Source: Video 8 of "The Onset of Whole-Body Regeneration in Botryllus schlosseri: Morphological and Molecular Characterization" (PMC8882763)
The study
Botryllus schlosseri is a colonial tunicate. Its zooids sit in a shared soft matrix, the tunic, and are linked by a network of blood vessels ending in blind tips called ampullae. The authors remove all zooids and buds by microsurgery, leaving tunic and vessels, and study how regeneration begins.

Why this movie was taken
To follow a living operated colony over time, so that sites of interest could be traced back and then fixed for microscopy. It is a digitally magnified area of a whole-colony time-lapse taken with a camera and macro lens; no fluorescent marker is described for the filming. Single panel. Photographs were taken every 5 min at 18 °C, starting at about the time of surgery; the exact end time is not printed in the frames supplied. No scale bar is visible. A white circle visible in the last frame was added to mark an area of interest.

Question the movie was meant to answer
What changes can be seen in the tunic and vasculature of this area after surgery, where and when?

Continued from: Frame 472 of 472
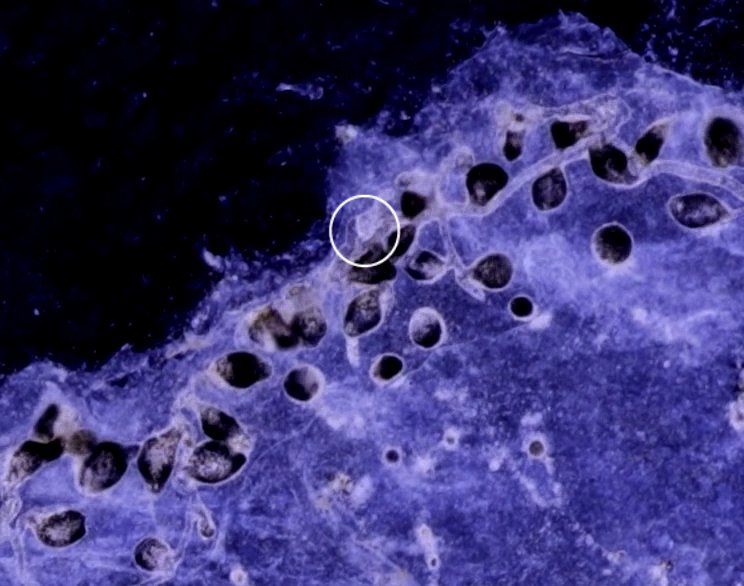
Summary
A Botryllus colony without zooids has lost its hearts but keeps its tunic, blood cells and contractile epithelial vessels. Here the remaining network contracted, broke up and partly survived. Over the first 3 h after surgery, marginal ampullae shrank and vessels drew inward from a nearly stationary tunic border. By 6–10 h the marginal trunk reopened and nearby ampullae swelled while many deeper ones shrank, probably because blood shifted toward the margin.

Between about 10 and 19 h, deep branches parted, retracted and fragmented. Some ampullae became sealed, isolated sacs, two of which turned steadily, in opposite directions, to the end; others collapsed. The marginal trunk and its short-stalked ampullae remained continuous to the end, about 31 h, though several ampullae became narrower or angular. Contracting epithelium probably drove this remodelling, with cell death possible.

A small body present at the cut edge from the start separated from the vessel, looked hollow by about 4 h, moved inward without sustained growth, then became part of a folded patch by about 29 h that later condensed. Two stretches of the movie repeat one photograph (frames 262–312 and 342–392), so apparent calm there carries no information, and the hours given here leave them out.

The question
The movie answers this partly. It clearly shows where and when the vasculature reorganised: retraction at the injured edge (frames 1–41), swelling there as deep ampullae shrank (78–117), loss of deep branches (117–232), then persistence of the marginal trunk with smaller changes (232–472). The tunic kept most of its outline, while vessel remnants within it faded or dispersed.

At the marked site, a pale body was visible from frame 1, stood apart from the vessel by 41, looked clearly hollow by about 55, moved inward by most of its own width between 41 and 206 while the nearby tunic stayed still, lost its crisp rim by 331, joined a broader patch by 450 and condensed by 472. In other Botryllus colonies, leftover bud tissue migrated to the peripheral vessel and fused with it before growing (PMC8675491); the path here fits that, but the body's identity is unresolved. No bud, layered vesicle or blood flow can be recognised, so this movie does not show regeneration beginning; sections of the fixed site would be needed.

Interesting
1. The marginal trunk survived while deep branches disappeared, leaving a faint paired outline in one former vessel's place (frames 232–472). Continued blood supply or tension may protect the trunk, and the outline may be an emptied tunic channel. The selective loss is clear; both explanations are guesses. Cell-death and basement-membrane staining, with high-speed imaging of flow, could test them.

2. Two isolated ampullae turned persistently (about 147–472): the pale cap of one made about two full turns in 17 h, and the contents of the other about one and a quarter turns the opposite way in 19 h. The steady, opposed directions argue against gravity or tunic drift. Sealed epithelium may crawl and roll the sac, or may drive the trapped blood cells around inside it. I am sure of the turning, less sure of complete sealing and of the motor. Labelled epithelium, viability dyes, dye injection into the trunk and confocal imaging would separate these.

3. The hollow-looking body moved toward the vessel without growth, then merged visually with its margin (41–472). It could be a surviving bud fragment or vessel tip, or a degenerating vesicle. Confidence in its identity is low. Lineage labelling, serial sections and epithelial, proliferation and cell-death markers could distinguish these.

